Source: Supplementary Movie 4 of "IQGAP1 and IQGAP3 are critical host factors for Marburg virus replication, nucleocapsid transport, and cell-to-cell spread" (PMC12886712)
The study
The authors knocked out the scaffold proteins IQGAP1, IQGAP2 and IQGAP3, singly or together, in human hepatoma Huh-7 cells, infected the cells with Marburg virus, and examined several steps of the viral life cycle.

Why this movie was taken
It is one of a pair (Movies 4 and 5) comparing actin at viral nucleocapsids in control Huh-7 cells and in cells lacking all three IQGAPs. This one is probably the control, but the caption does not say. Cells were infected with a recombinant virus expressing VP30-GFP, which labels nucleocapsids (green; rods about 1 µm long), and transfected with Tag-RFP-actin (red). Single panel, close-up of a small part of a cell, widefield live imaging with a 63x oil objective. White circles and thin grey lines are a tracking overlay: circles mark two tracked particles, lines their tracks. Printed clock 0 to 22.586 s, 24 frames, about 1 s apart. Scale bar 0.5 µm.

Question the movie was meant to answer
Is actin signal found at nucleocapsids, where on the particle, and how does it relate to any movement?

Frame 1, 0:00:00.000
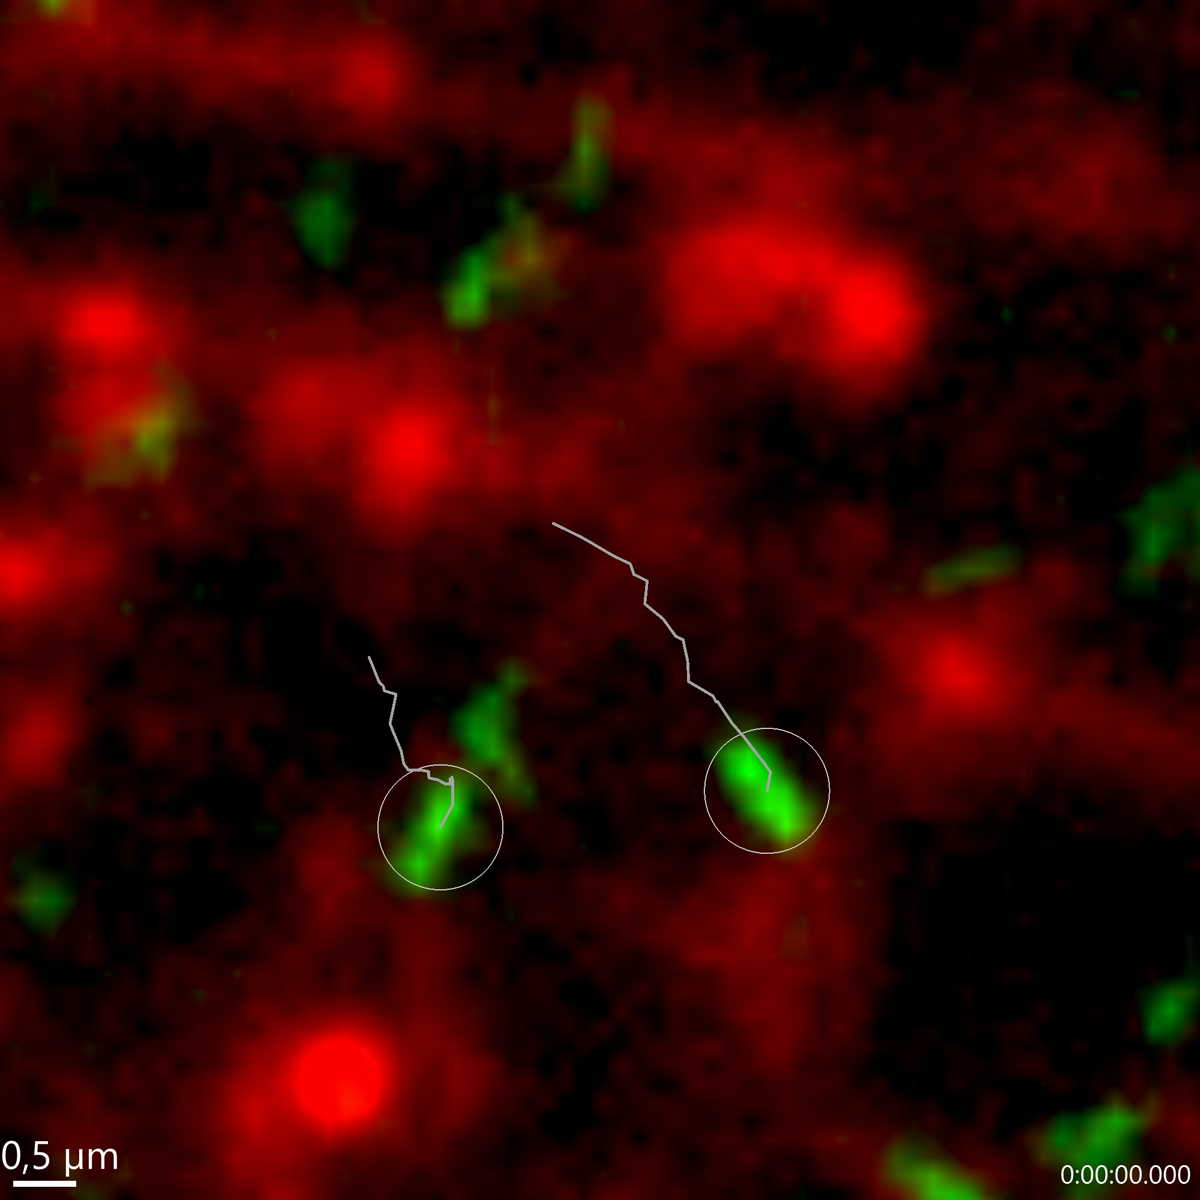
The system is Marburg virus nucleocapsids moving through the cytoplasm of a hepatoma cell. Each is viral RNA wound in nucleoprotein, with VP35, VP24, the polymerase and VP30, here labelled by VP30-GFP. From other work, nucleocapsids assemble in inclusion bodies, then travel to the plasma membrane to be enveloped and bud. That transport depends on actin polymerization, with Arp2/3-built branched filaments thought to push from one end of the rod. IQGAPs bind actin and its regulators, so they could help organize this motor. The test is whether actin gathers at the particle, at which end, and whether that goes with movement.

At time zero, the two tracked nucleocapsids are separate, roughly 1 µm rods, the size of single particles outside an inclusion. Neither carries a bright actin focus. Diffuse actin lies just beyond the lower end of the one nearer the cell region's right side, which could be an early tail or merely background cytoplasm. The strongest actin patches sit away from both rods, while a few untracked nucleocapsids overlap actin, which in widefield may mean only stacking in depth. The tracks are already drawn, apparently the paths to come, spanning about 2.8 and 1.5 µm net; a single frame cannot show motion.

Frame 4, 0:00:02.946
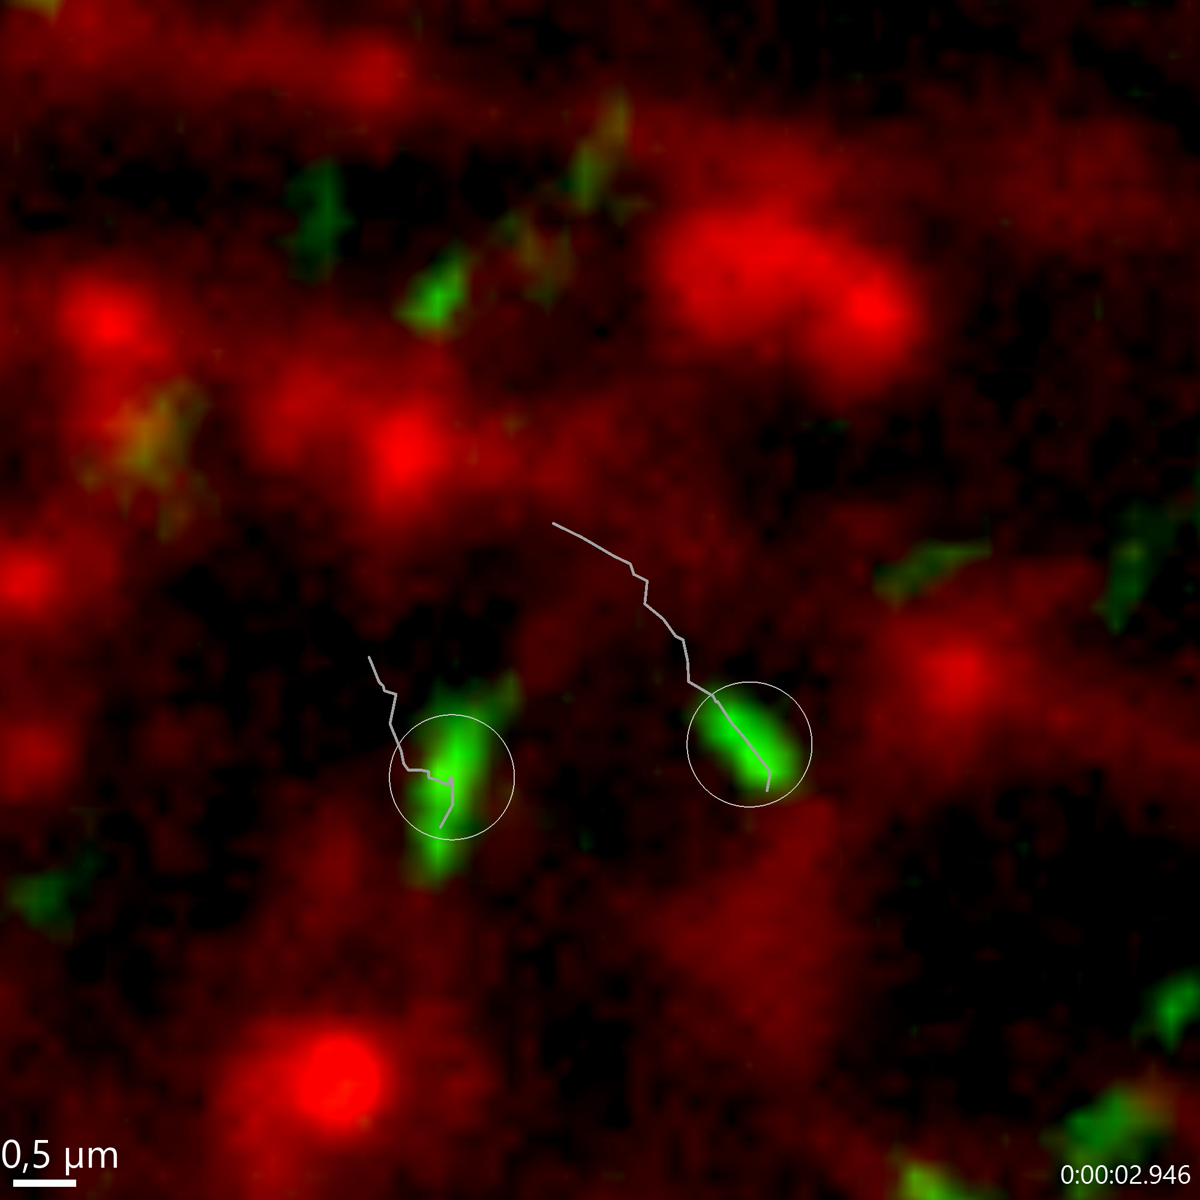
The nucleocapsid nearer the cell region's right side is now travelling lengthwise, one end leading. It advances about 0.4 µm in 2.9 s, roughly 0.14 µm/s, while the large actin patches stay put, so this is not cell drift. The diffuse actin behind it now reaches up in a wedge toward its trailing end, and no actin focus sits at the leading end. This favours the tail reading over background, and fits filaments polymerizing at the rear and pushing. The signal is still faint and broad, though, and three seconds of association cannot prove it drives the rod.

The other tracked nucleocapsid is less clear. Its lower end barely advances while a neighbouring nucleocapsid comes to overlap its upper end, so much of its similar tracked shift may come from two rods blurring into one rather than transport. No distinct actin tail marks it. Several untracked nucleocapsids also shift by about 0.3 µm, in differing directions, suggesting particles move independently.

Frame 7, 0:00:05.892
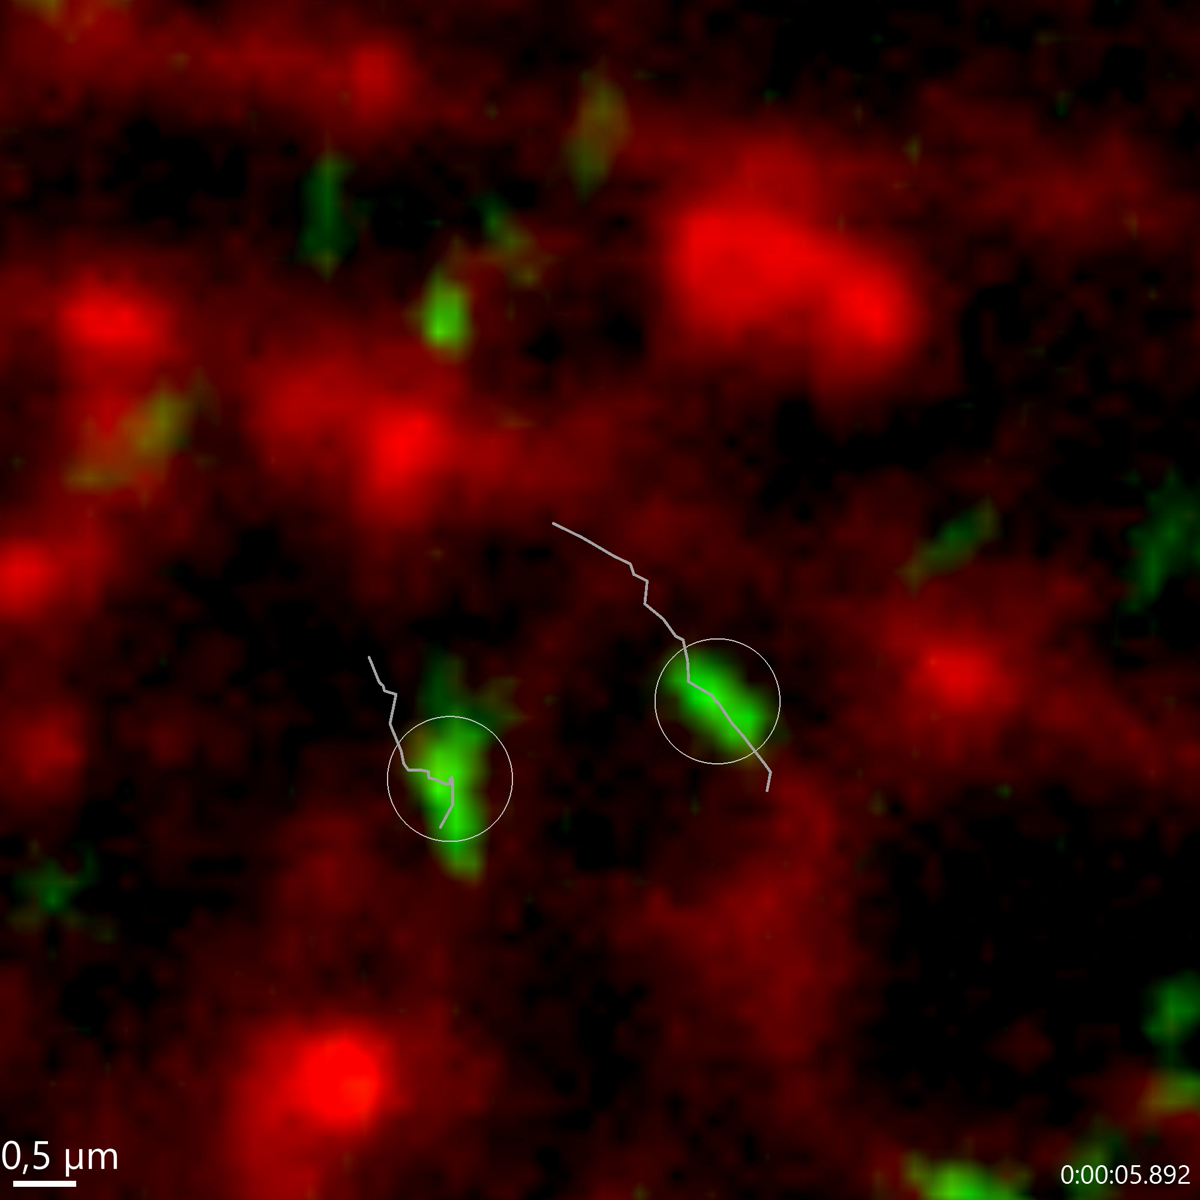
The nucleocapsid nearer the cell region's right side keeps travelling end-first along its long axis, covering about 0.43 µm at an average near 0.15 µm/s, much as before. Its step is small at first and larger over the last two seconds, so propulsion may be uneven. Actin follows it: the body of the wedge stays in place, but its narrow tip lengthens by about 0.35 µm along the path and still reaches the rod's rear. Cytoplasm that was actin-poor before the rod passed now carries roughly twice the signal, while cytoplasm to either side changes less. Filaments left in place behind the rod, with new growth at its rear, are what a comet tail should look like, so the tail reading gains support. The tip is dimmer than the wedge, as a young tail could be.

The other tracked nucleocapsid makes almost no net progress. It pivots, its lower end swinging sideways, while two faint projections separate at its top, supporting overlapping particles. A weak actin overlap on its flank could be filaments or stacking in depth. Nearby untracked rods also turn and shift slightly, probably by diffusion or brief pushes.

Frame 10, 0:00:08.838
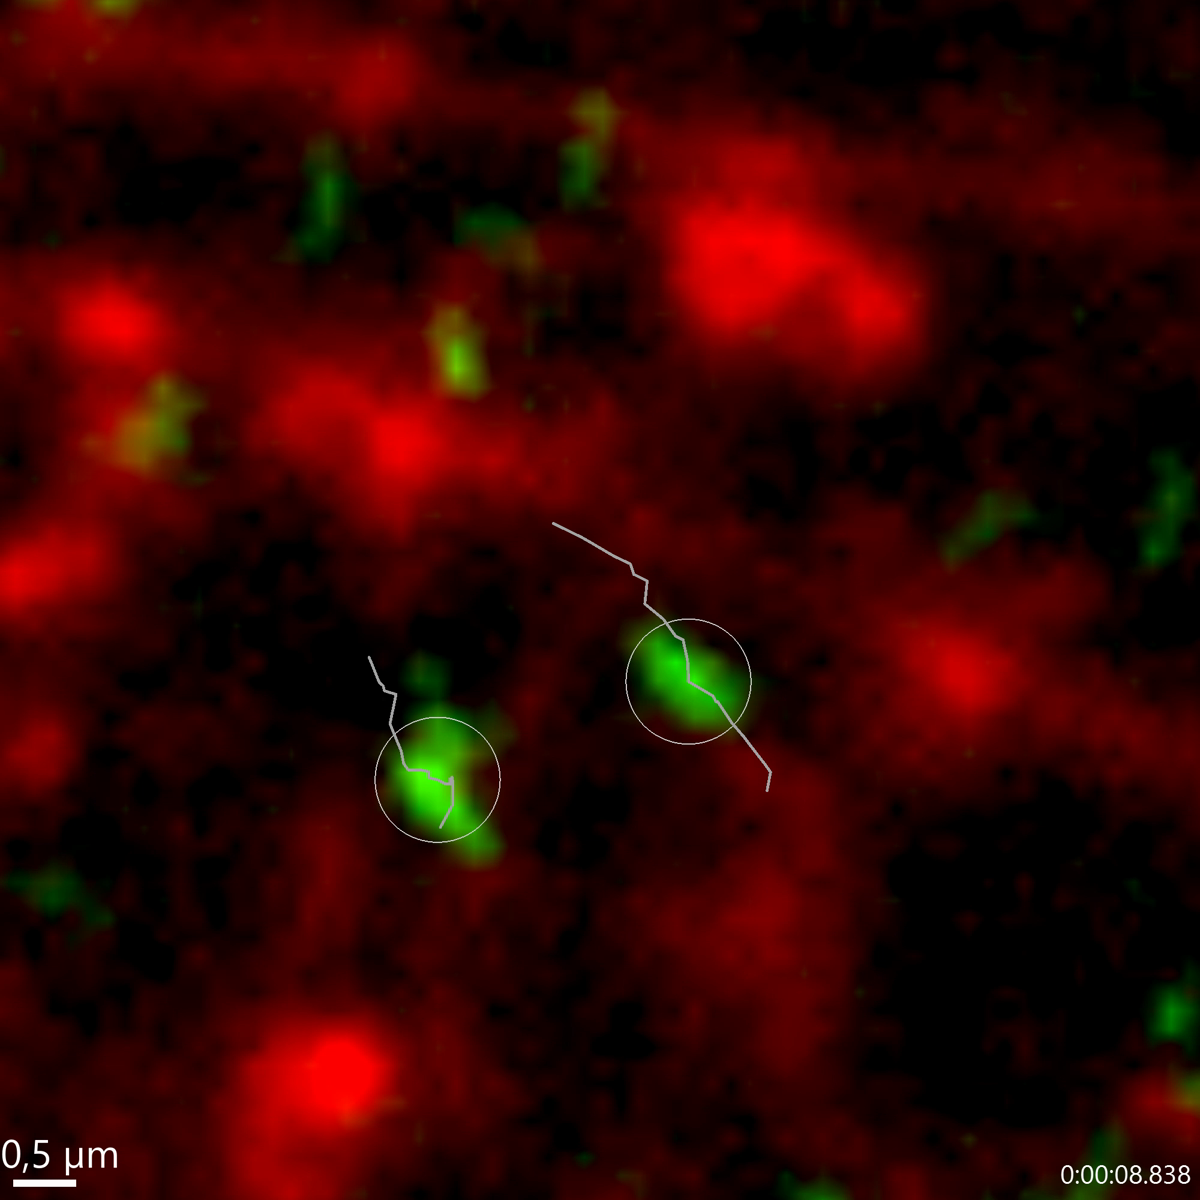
The nucleocapsid nearer the cell region's right side now moves in a stop-and-go way. It nearly stalls for two seconds, then jumps about 0.2 µm within one second, its leading end still in front. The net advance is only about 0.28 µm, or 0.1 µm/s. The actin trail reaches its rear end during the stall, and the jump then leaves a gap of roughly 0.2 µm. The rod therefore seems to slip ahead of its tail rather than lose it, since the stretch already travelled goes on gaining actin. No focus sits at the leading end. Why the jump comes without a brighter rear is unclear; the newest filaments may be too few to detect.

The other tracked rod stays put. Its lower end swings outward and a faint neighbour pulls away from its top, supporting overlap of two particles. Actin overlapping its upper flank becomes somewhat stronger, which could be filaments gathering on the particle or stacking in depth.

An untracked rod near the central actin patch travels about 0.3 µm lengthwise toward it, and an actin strand strengthens behind it where the rod had been, while cytoplasm on either side does not. This fits an early tail, though the patch itself lies close.

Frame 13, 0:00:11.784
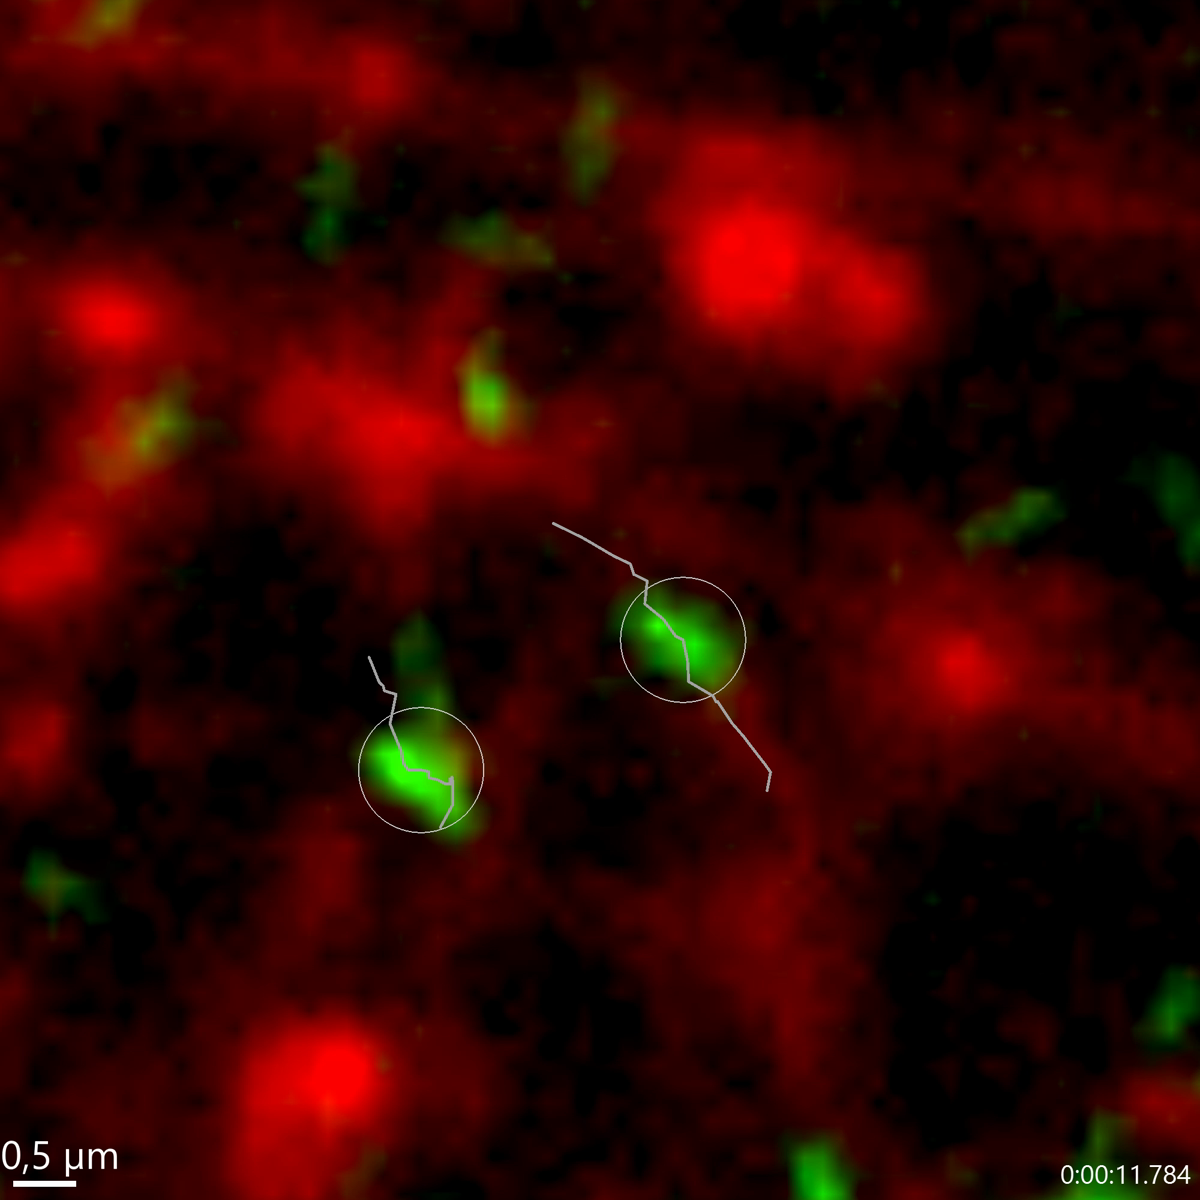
The nucleocapsid nearer the cell region's right side resumes its travel after about a second of near stalling, with two steps of roughly 0.15 µm each. Its actin trail lengthens faster than the rod moves, by about 0.5 µm, and nearly closes the gap left by the last jump, while the leading end stays free of actin. The trail is now a narrow strand along the path just taken, about twice as bright as the cytoplasm beside it and absent there before the rod passed. A pre-existing filament would not grow in step with the particle, so a comet tail formed at the rear is the better reading.

The other tracked nucleocapsid settles into a cleaner rod and shifts only about 0.15 µm, as its faint neighbour draws apart above it. Actin stays on its flank and continues to strengthen, so the association looks sustained, but it is lateral and brings little movement yet.

The untracked rod by the central actin patch travels another 0.4 µm along the patch edge and turns. The actin strand persists behind it on the route it took. This supports a tail, although actin from the patch itself now overlaps the particle.

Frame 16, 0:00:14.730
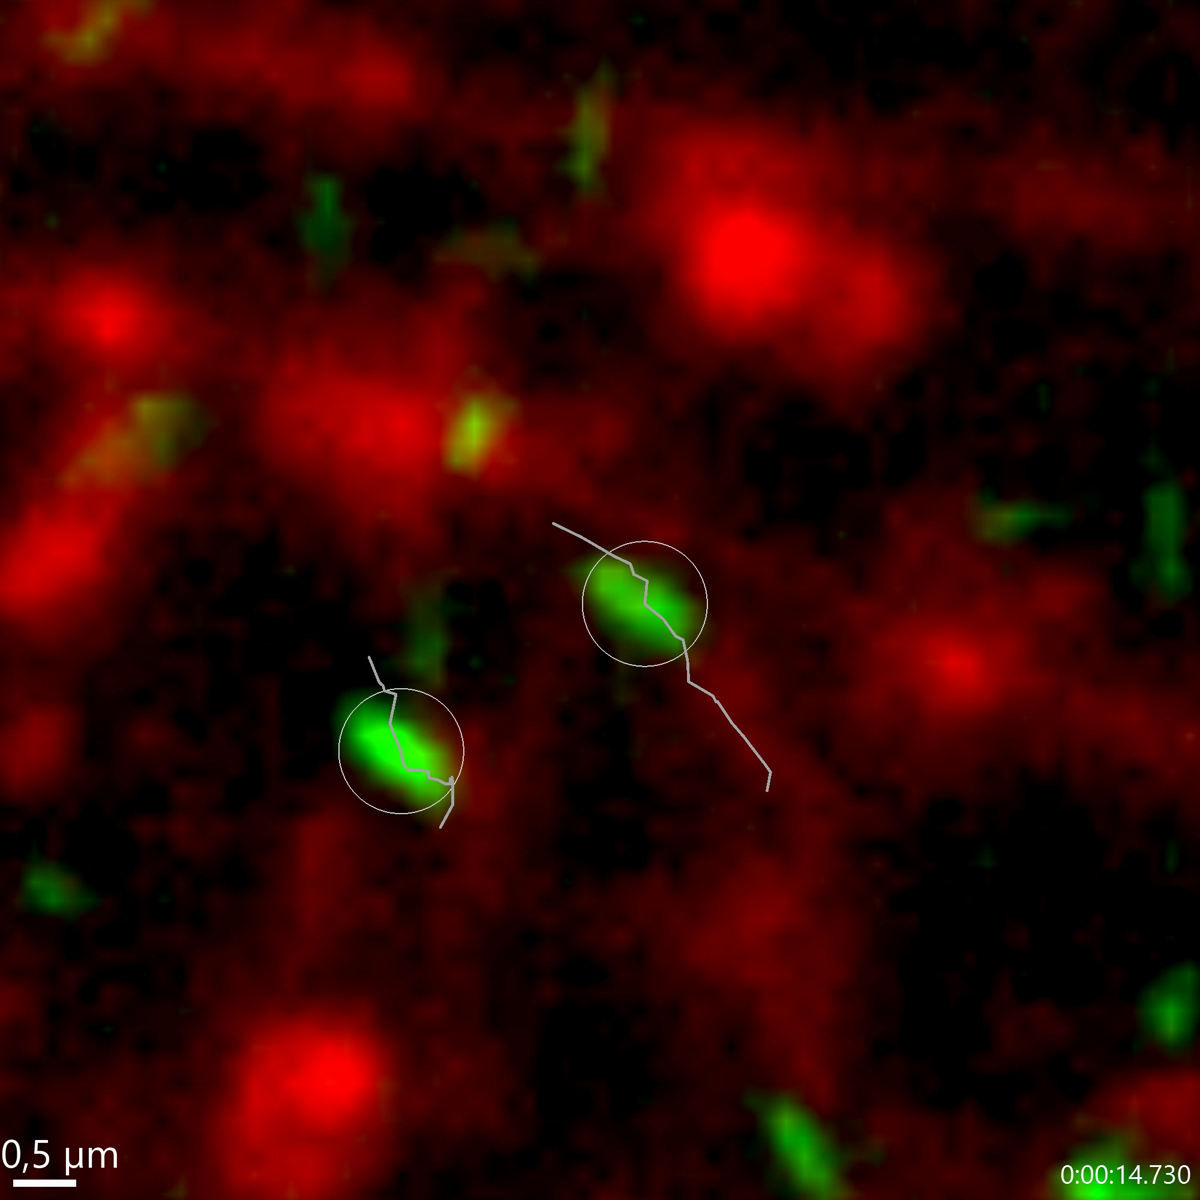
The nucleocapsid nearer the cell region's right side is still driven forward end-first, advancing about 0.4 µm (0.14 µm/s on average). It barely moves in the first second, then takes steps of roughly 0.15 to 0.2 µm in each of the next two, so its pausing and restarting continue. Its actin tail lengthens with it and keeps its front edge within about 0.1 µm of the rear end, with no focus at the tip. The newest part of the tail does not brighten as the rod speeds up; it fills in over the seconds after the rod has gone by.

The other tracked nucleocapsid, now separate from its faint neighbour, starts to move along its own axis: its upper end advances while its lower end withdraws, for a net 0.2 µm. This is its first shift that overlap cannot easily explain. At the same time the actin on its flank brightens and comes to lie at its trailing end, roughly doubling there. An actin focus building at one end just as lengthwise travel begins is what rear polymerization predicts.

The untracked rod by the central actin patch moves about 0.3 µm farther into it and overlaps more actin, which entry alone could explain.

